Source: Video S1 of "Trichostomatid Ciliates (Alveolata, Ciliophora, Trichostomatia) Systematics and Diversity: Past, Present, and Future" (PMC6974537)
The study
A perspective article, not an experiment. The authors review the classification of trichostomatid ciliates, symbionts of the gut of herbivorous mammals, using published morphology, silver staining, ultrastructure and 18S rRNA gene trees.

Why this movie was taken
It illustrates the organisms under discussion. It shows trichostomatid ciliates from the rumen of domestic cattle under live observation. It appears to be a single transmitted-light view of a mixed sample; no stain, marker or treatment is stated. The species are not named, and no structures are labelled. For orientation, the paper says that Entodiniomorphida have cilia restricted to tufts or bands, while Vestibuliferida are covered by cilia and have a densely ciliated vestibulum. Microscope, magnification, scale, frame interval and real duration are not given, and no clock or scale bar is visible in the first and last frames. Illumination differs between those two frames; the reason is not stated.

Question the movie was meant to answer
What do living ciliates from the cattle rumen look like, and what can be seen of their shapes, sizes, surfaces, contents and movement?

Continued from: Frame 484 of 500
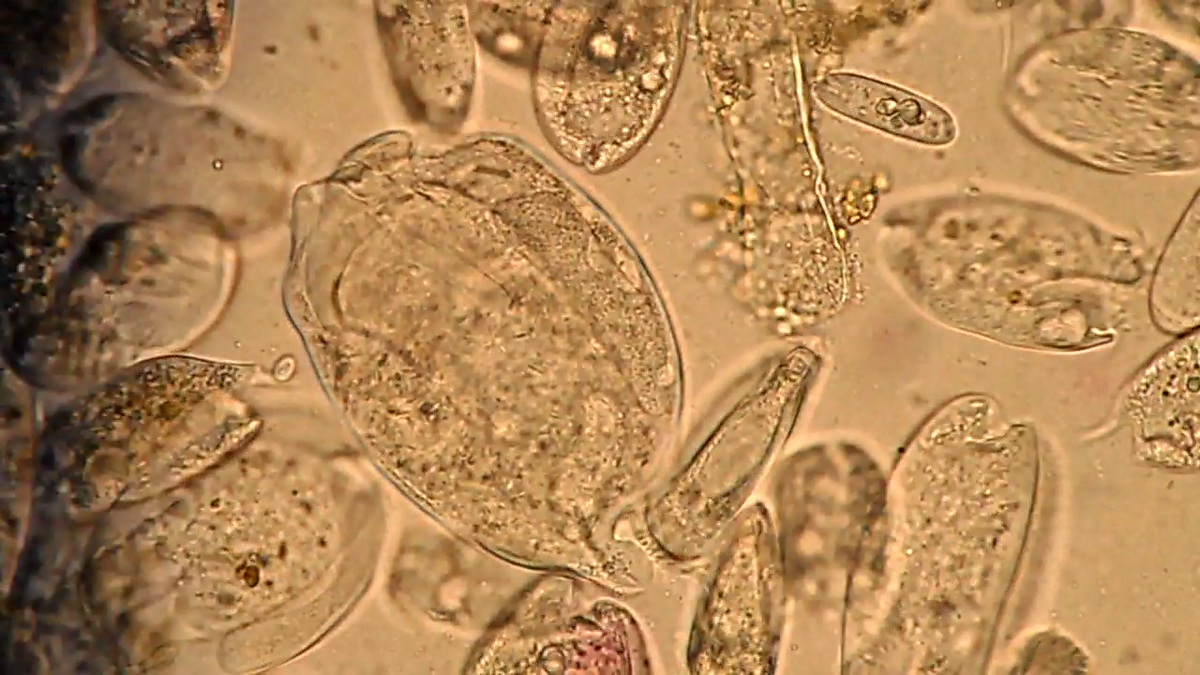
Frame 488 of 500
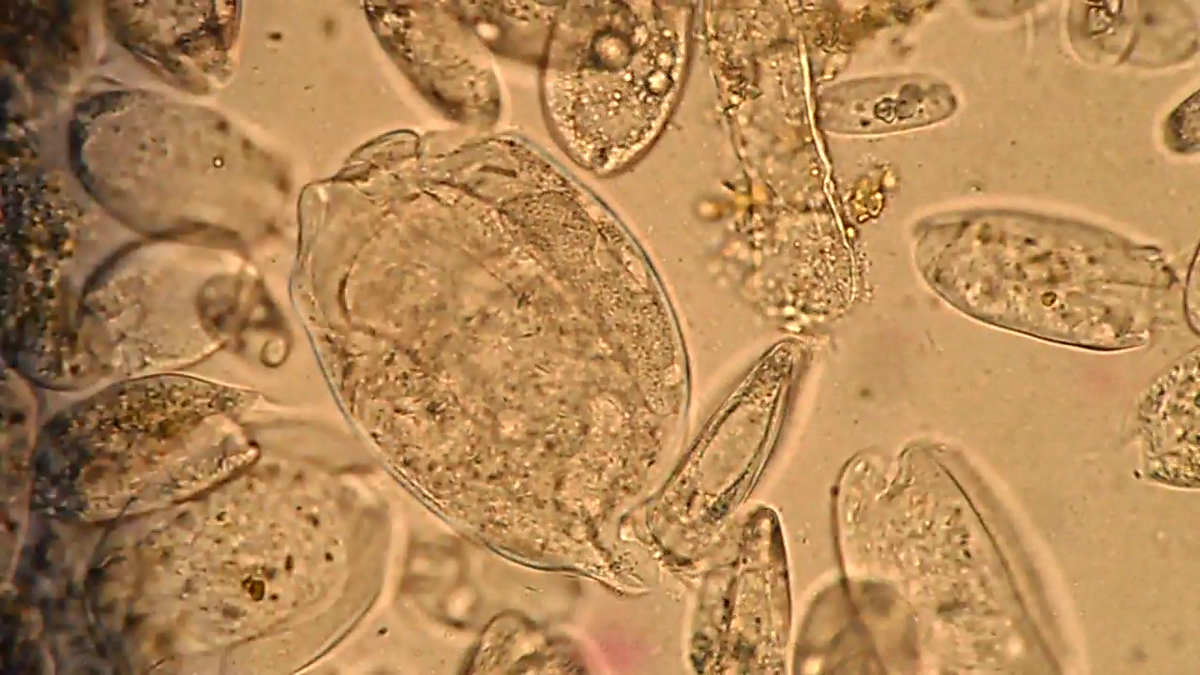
The entodiniomorphid near the debris eases away and turns its oral cleft out of view. The cleft between its two projections narrows, leaving a nearly smooth end with faint lengthwise lines, while the whole body also narrows, midpiece as well as oral end. A flattened cell rolling toward its edge would do both at once, so rolling is at least as likely as retraction of the lip and ciliary zones. The brown inclusion keeps its place in the body.

A small ciliate with round inclusions crosses the pale cell beside the giant's lips and emerges beyond its margin, so it passed above or below. It reaches a tiny oval body lying free in the fluid, which stays put, showing no uptake.

The notched ciliate slides down and tilts, keeping its notch through the turn. A large ciliate at the far edge swims out of view.

The cell below the giant's lobe withdraws and leaves the tint behind as a soft patch in clear fluid. The tint therefore belongs to no cell; it is fixed, probably optical or out-of-focus material. The giant is unchanged.

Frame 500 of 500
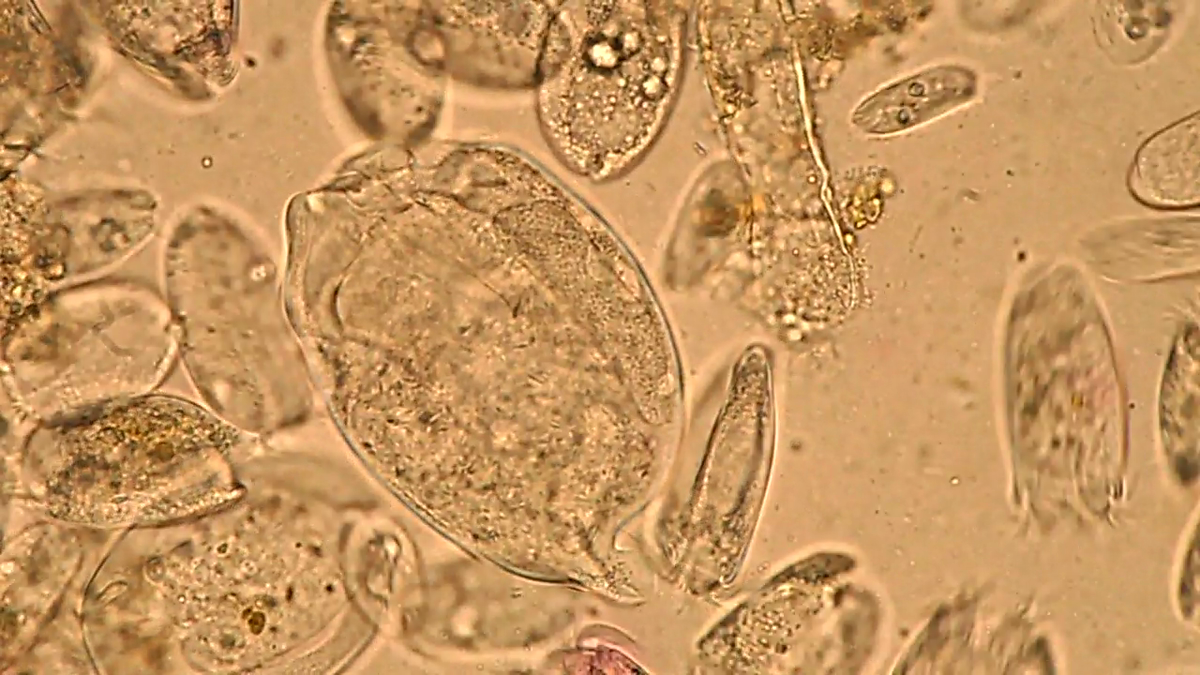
The entodiniomorphid beyond the debris swings its oral end downward until it stands upright, and that end, narrow before with only short strands showing, now carries two separate splayed tufts. Rolling back onto a broader oral face would expose them; re-extension of the ciliary zones is also possible, and one pass cannot separate the two. No stroke is resolved.

A small ciliate beside the debris swims across it, blurs and reappears on the giant's side, while a similar ovoid takes its former place; tracking shows an exchange of cells, not one pausing.

On the giant's opposite flank, the pale oval cell turns upright and slides into the gap. The ovoid with round inclusions continues down the flank to overlap the pale ciliate's edge. It probably leaves the tiny free body behind, so no uptake occurred.

A cell with folded edges moves up into the fixed tint below the lobe and takes on its colour, as others have done, so the patch has not become a body of its own. The giant barely changes.

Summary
Rumen ciliates are symbiotic cells that, from other work, live without oxygen, swim and feed with cilia, and ferment plant material. The movie gives no real times, so frames serve as times. From frame 14, small cells passed one another in different directions around a nearly stationary giant, favouring self-propulsion over a shared current. Through frames 105–242, a brown-filled entodiniomorphid with a long tail spine pivoted, left the debris and swam out of view oral end first, its load compact throughout. A pale ciliate arrived by frame 180 with splayed oral cilia above two internal bundles, which it kept through later turns (384, 447). A large ciliate turned between frames 268 and 293 to show long oral cilia at one end and stout caudal spines at the other. Flattened cells rolled, paused in the crowd and moved on. Cells that looked striped or hairy did so mainly while moving, as their grains smeared. The giant kept its firm outline and internal bands; its apparent growth and shrinkage between frames 293 and 352 was magnification. No ingestion, division or resolved ciliary stroke appeared. Apparent changes in cell numbers often reflected lighting, and a fixed tint coloured cells that crossed it.

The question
The movie answers the question partly. It shows diversity of form and contents clearly: a giant beside many smaller ovoid, elongate and flattened cells, with lobes, single or multiple caudal spines, granules, round inclusions and brown masses (frames 100, 280, 354 and 500). One surface type is well supported: cilia in tufts or bands at the oral end of otherwise bare cells, the entodiniomorphid plan (frames 79, 131, 268, 302 and 384). Cells covered in cilia, the vestibuliferid plan, are not securely seen. The stripes and hairs at frames 113, 247 and 325 vary with movement, and the clearest of these cells show cilia at one end. Small ovoids with round inclusions and no visible tufts remain possible candidates. Swimming, pivoting and rolling are clear across frames 14–500. Sizes can only be compared with one another, because magnification shifts and there is no scale bar. Species, swimming speed, ciliary beat and the identity of most contents remain unanswered.

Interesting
First, a dark inclusion in one elongate ciliate moves from its fringed, probably oral end inward over frames 2–15, closing over a third of its distance to two others, and then stops. This may be recently caught food passing into the endoplasm, the nearest thing to feeding in the movie. My confidence is moderate, since capture was not seen. Offering fluorescent starch grains or beads and filming single cells would test it.

Second, the giant hardly moves and shows no clear extended cilia. It could be compressed, resting with its cilia retracted, or harmed by cooling or oxygen. Its immobility is clear, its cause is not. Warm, anoxic chambers of different depth, with a viability dye, would separate these.

Third, a long, finely granular body lies along the giant's flank, with small clear ovals between it and the cortex (frames 117, 354 and 500). It is probably the macronucleus with contractile vacuoles; related *Epidinium* has two such vacuoles on its dorsal side (PMC10744686). The most prominent oval stays bright from frame 19 to 283, so no emptying was seen, and my confidence is moderate. DNA staining, iodine for skeletal plates and longer filming of the ovals would test this, and single-cell 18S sequencing would identify the species.

